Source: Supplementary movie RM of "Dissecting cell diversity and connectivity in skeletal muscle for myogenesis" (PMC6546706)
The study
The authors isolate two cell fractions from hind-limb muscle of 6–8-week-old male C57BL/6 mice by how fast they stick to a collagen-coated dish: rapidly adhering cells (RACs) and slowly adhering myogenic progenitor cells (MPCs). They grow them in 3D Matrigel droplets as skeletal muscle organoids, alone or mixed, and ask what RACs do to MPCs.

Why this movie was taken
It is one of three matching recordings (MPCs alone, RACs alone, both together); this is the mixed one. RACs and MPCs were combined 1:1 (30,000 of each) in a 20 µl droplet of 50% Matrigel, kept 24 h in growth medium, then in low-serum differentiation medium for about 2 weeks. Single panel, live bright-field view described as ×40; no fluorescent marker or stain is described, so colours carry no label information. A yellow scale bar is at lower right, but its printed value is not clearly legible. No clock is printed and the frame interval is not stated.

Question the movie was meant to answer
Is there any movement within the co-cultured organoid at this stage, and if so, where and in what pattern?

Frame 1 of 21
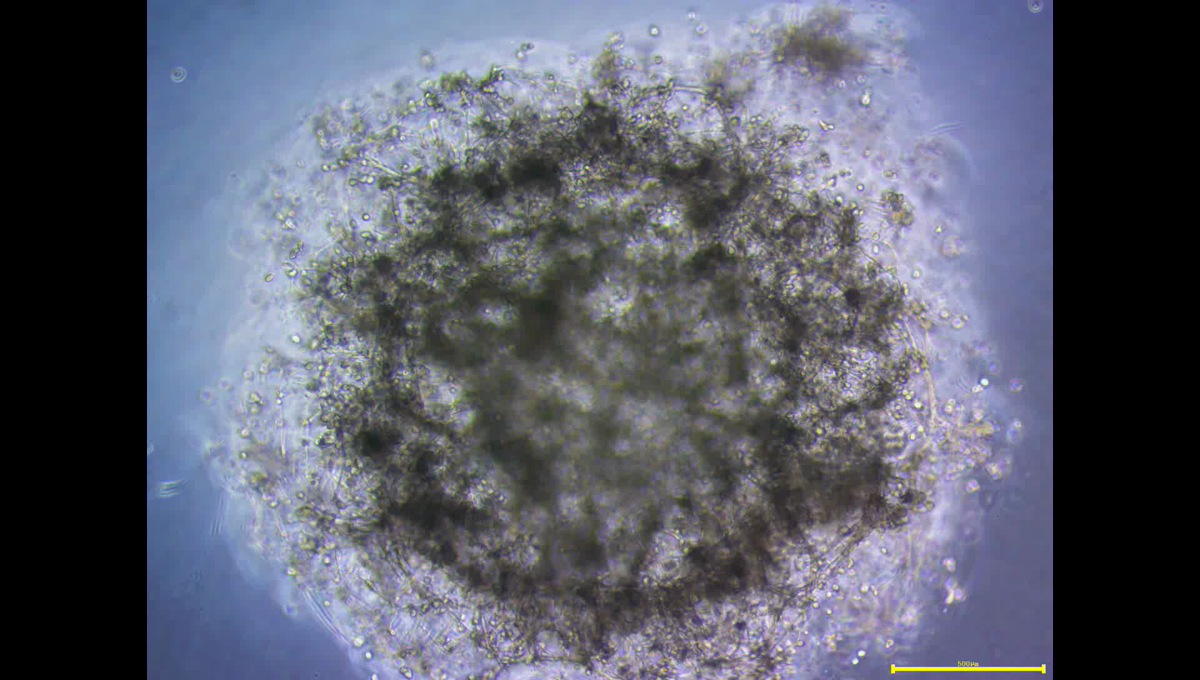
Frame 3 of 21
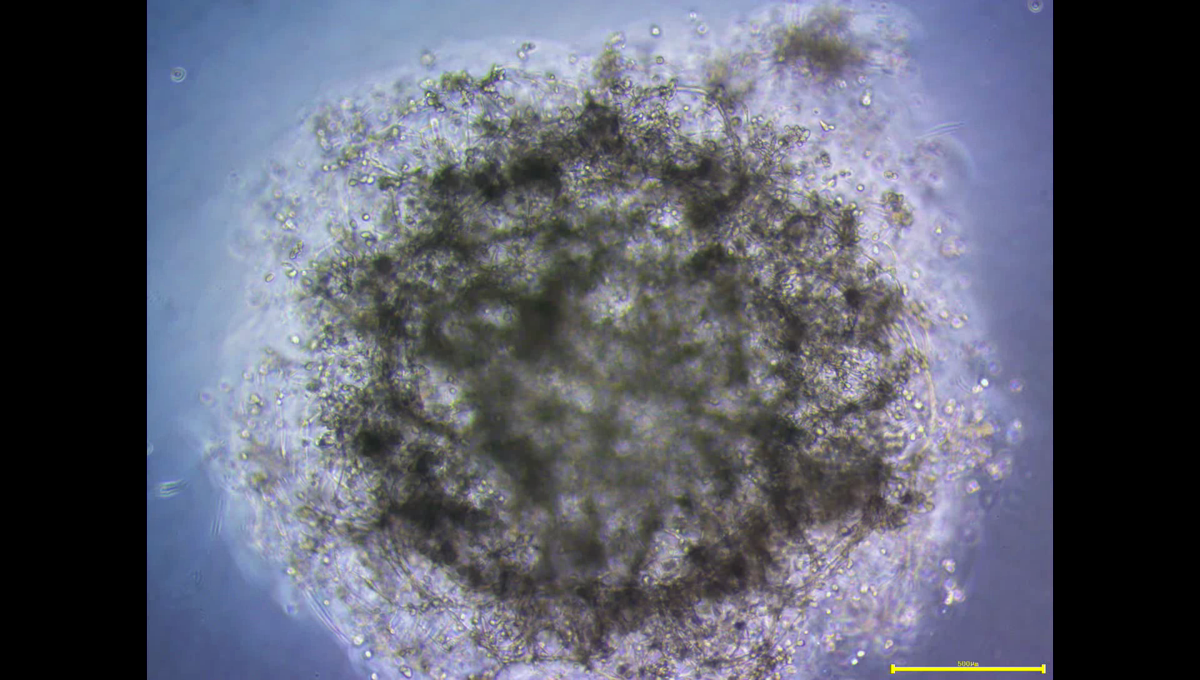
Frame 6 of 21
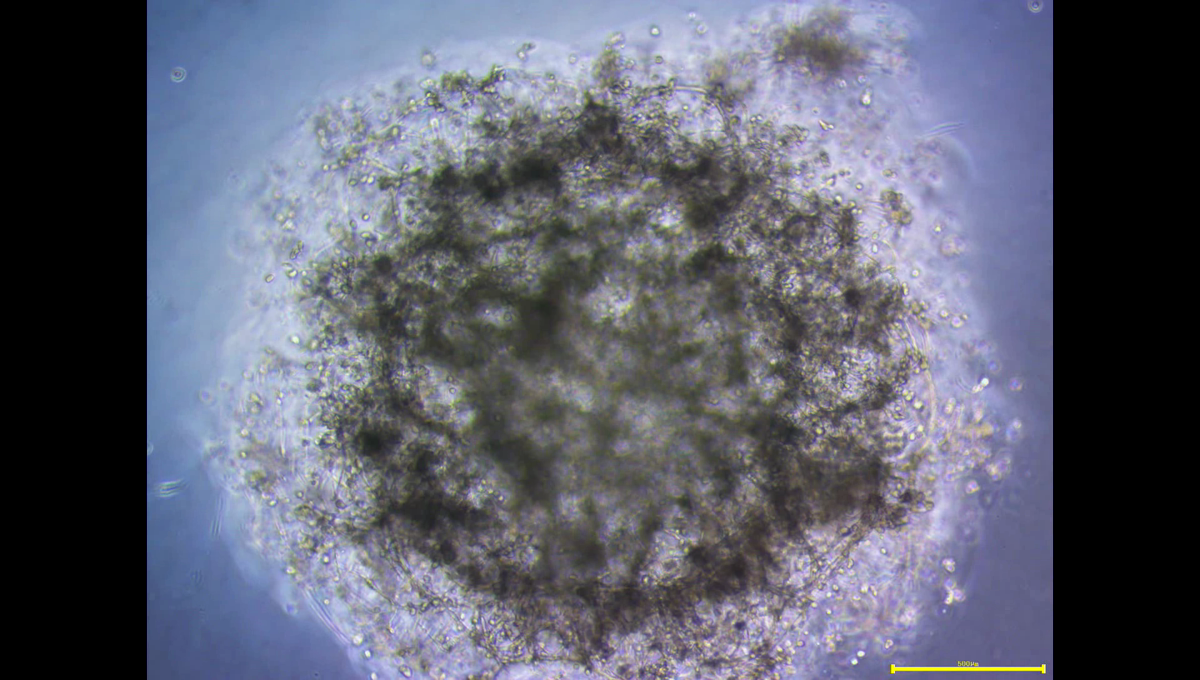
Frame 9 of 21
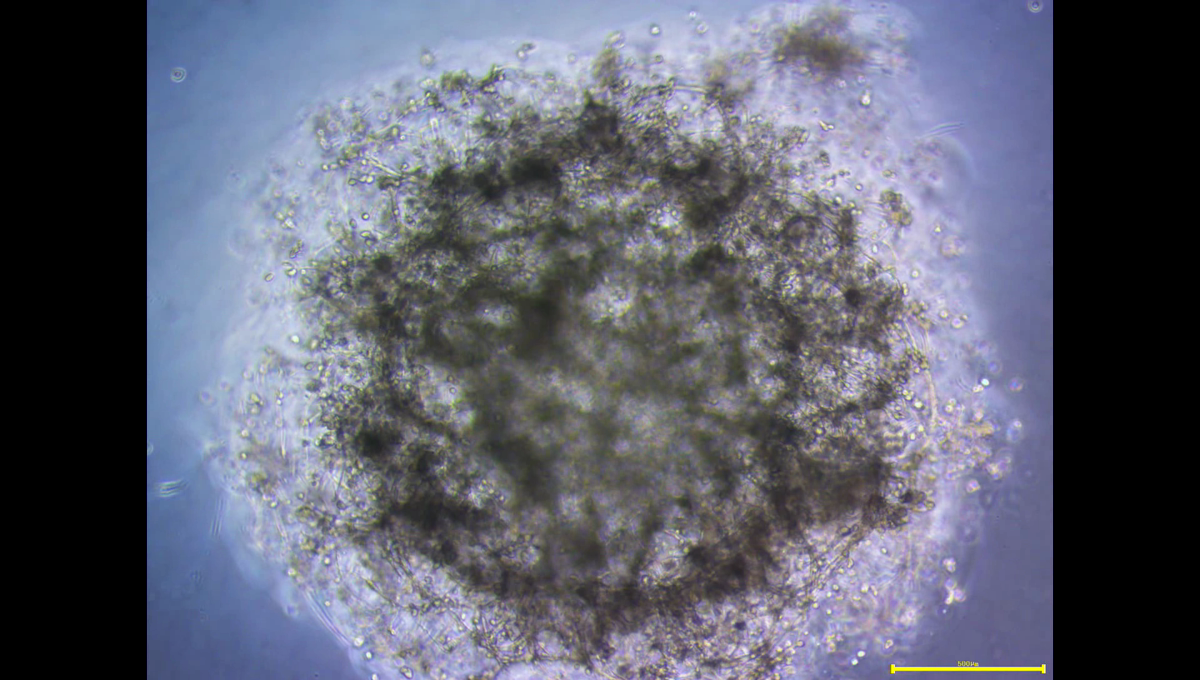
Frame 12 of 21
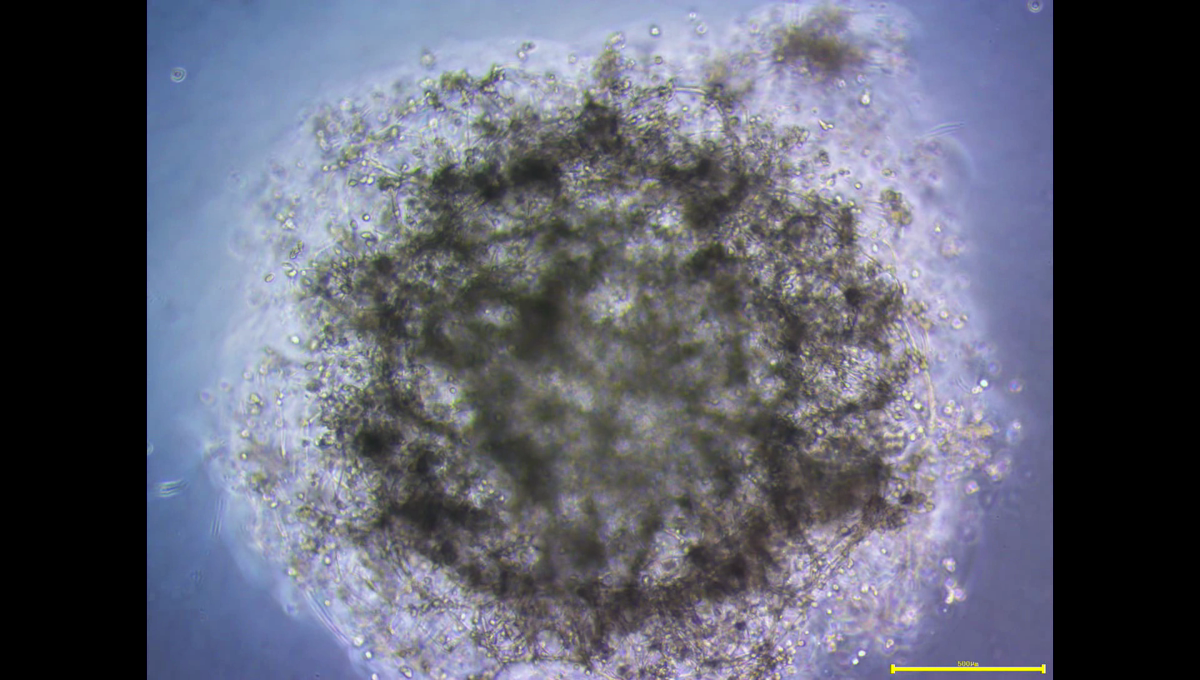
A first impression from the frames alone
Separate rim regions move at different times, as if each had its own source of excitation. Seen: the upper rim pulls in and returns at frames 5-6, the opposite flank shifts at 6 and reverses at 7, the marginal-strand flank moves and reverses at 11-12, and the oblique bundle does so at 20-21 as the upper rim begins to move. The notes report coherence over a few hundred micrometres and almost none at about a millimetre. Established: cultured myotubes can contract spontaneously without nerve, and mature fibres are not electrically coupled like cardiac cells. Inference: the organoid is a mosaic of independent contractile units joined mainly through matrix. This is the most direct answer to the movie's question. The unknown frame interval could turn a fast travelling wave into apparently unrelated events.

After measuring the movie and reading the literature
Opposite sides of muscle organoid twitch unsynchronised
In one lab-grown ball of mouse muscle cells, patches a few hundred micrometres wide keep jerking, and opposite sides two millimetres apart show no detectable shared timing, but the 21-frame movie is too sparse to show what starts each jerk, in what order they happen, or whether a weak link exists.

What the movie cannot show comes first. It cannot reveal what excites each region, since there is no calcium, voltage or myosin-block test. It cannot order the events: a tile's position in one frame says almost nothing about the next (autocorrelation 0.07). And motion is partly locked to image rows, as line-by-line camera readout would produce, so comparing the upper rim with the flanks is unsafe.

What is seen is continual local jerking. This mixed organoid's tissue shifts 0.74 px (2.4 µm) per frame, against 0.28 px in progenitors alone and 0.05 px in helper cells alone. Artificial shifts were recovered accurately. Three of the first reader's four named events occur as described; the lower-right one peaks at 17->18, not 20-21. They are peaks on motion that never stops.

The fair test of independence compares left and right flanks in the same rows, 2 mm apart. In the co-culture 0 of 4 row bands show association (pooled p 0.85). In progenitors alone 4 of 4 do, even in windows of 21 frames. Artificial sharing of half the variance was detected in 56 of 60 trials, but 20% in only 16. A dominant common beat is therefore disfavoured; weak coupling is not. With distance, association falls from 0.64 at 200-400 µm to chance beyond 1.5 mm.

Some measurements pull the other way. Sideways correlation is slightly positive in all four bands (pooled 0.20, p 0.14) and 2.5 null deviations above zero for tiles 1.4-2.1 mm apart. Three distant pairs of regions reach nominal p below 0.05 on frame steps, uncorrected for 28 pairs. Association at 1-1.5 mm is slightly above chance.

My best reading is several asynchronous contractile patches in this one organoid, about 65%. Separate sources of excitation, about 35%, remain inference; brief undersampled waves are the main rival. Some cultured rat myotubes appear electrically interconnected, so uncoupling cannot be assumed.

The source paper reports stronger contraction in co-culture and a bright rim on its time-averaged map, not synchrony; the supplement on organoid size shows no motion. The nearest known result is that flat primary mouse myotubes start unsynchronised and later fire together. What is left as new is modest: a coherence length in one 3D organoid. Fast global-shutter recording with a calcium reporter and myosin block would decide.

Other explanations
1. Fast travelling or multi-origin excitation undersampled by the movie (about 22%). For: lag-1 autocorrelation 0.07; flat primary mouse myotubes synchronise over a chip, e.g. 15.8 Hz, with several start points. Against: nearly simultaneous contraction should give same-row association, and 0 of 4 bands show it; no pair or lag beats the maximum-statistic null (best 0.72, 95% limit 0.73), though that test is weak with 21 frames. Brief irregular waves with delays comparable to a twitch are not excluded.

2. Vibration or droplet wobble with line-by-line readout (about 5% as whole cause; very likely a part). For: row-locking, dominant in the MPC movie. Against: 0.58 px remains after row-median removal; off-tissue marks do not move with tissue, although they are out of focus and may not lie in the specimen plane; vibration would be shared between flanks.

3. One weakly shared source plus local activity, or one source with varied mechanics (about 7%). For: positive sideways r and the nominal distant pairs. Against: RV allows different directions yet is at chance beyond 1.5 mm. Shared variance of about half or more is disfavoured; 20-30% is not.

4. Compression or noise (about 1%). Against: gradual 330 µm ramps by independent block matching, injection test, still RAC movie.

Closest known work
Nearest: PMC6190753 (opened by passages). Primary mouse myotubes on a dense electrode chip contract without nerve; early activity is somewhat random between electrodes, and in all 9 cultures later synchronises, with several wave origins. Same: nerve-free primary mouse muscle, unsynchronised stage. Differs: flat culture, electrical recording. Left as new: only a mechanical coherence length (chance level beyond 1.5 mm) in one 3D adult-cell organoid at 2 weeks.

PMC5095645 (opened by passages): rat myotubes, some cultures electrically interconnected at 7 days; cites work on electrical independence. Weakens the assumption that cultured myotubes are uncoupled.

PMC4337710 and PMC5760720, opened by passages: human 3D bundles contract spontaneously; no regional timing in passages read.

PMC12078942 (opened by passages): mouse primary-tissue organoids, low-amplitude spontaneous contractions; no regional synchrony in passages read.

PMC12109395: opened, no match for the terms searched.

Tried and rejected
Whole-frame registration was held at zero by black borders, so it is not evidence of stillness. First mark-tracking attempt failed on a software option and was redone. Lower-left following upper rim by one frame (0.75 on steps; 0.66 on positions) lies inside the maximum-statistic null. Whole-rim squeeze: 6% of radial variance. Frame tearing: block matching showed gradual ramps, but same-row versus same-column correlations then revealed row-locking. Row-median subtraction also removes real upper-rim motion that fills its rows, so the main test compares flanks within rows. The count of large steps with no joint case (0 of 13) was dropped as evidence because chance predicts about 0.3.

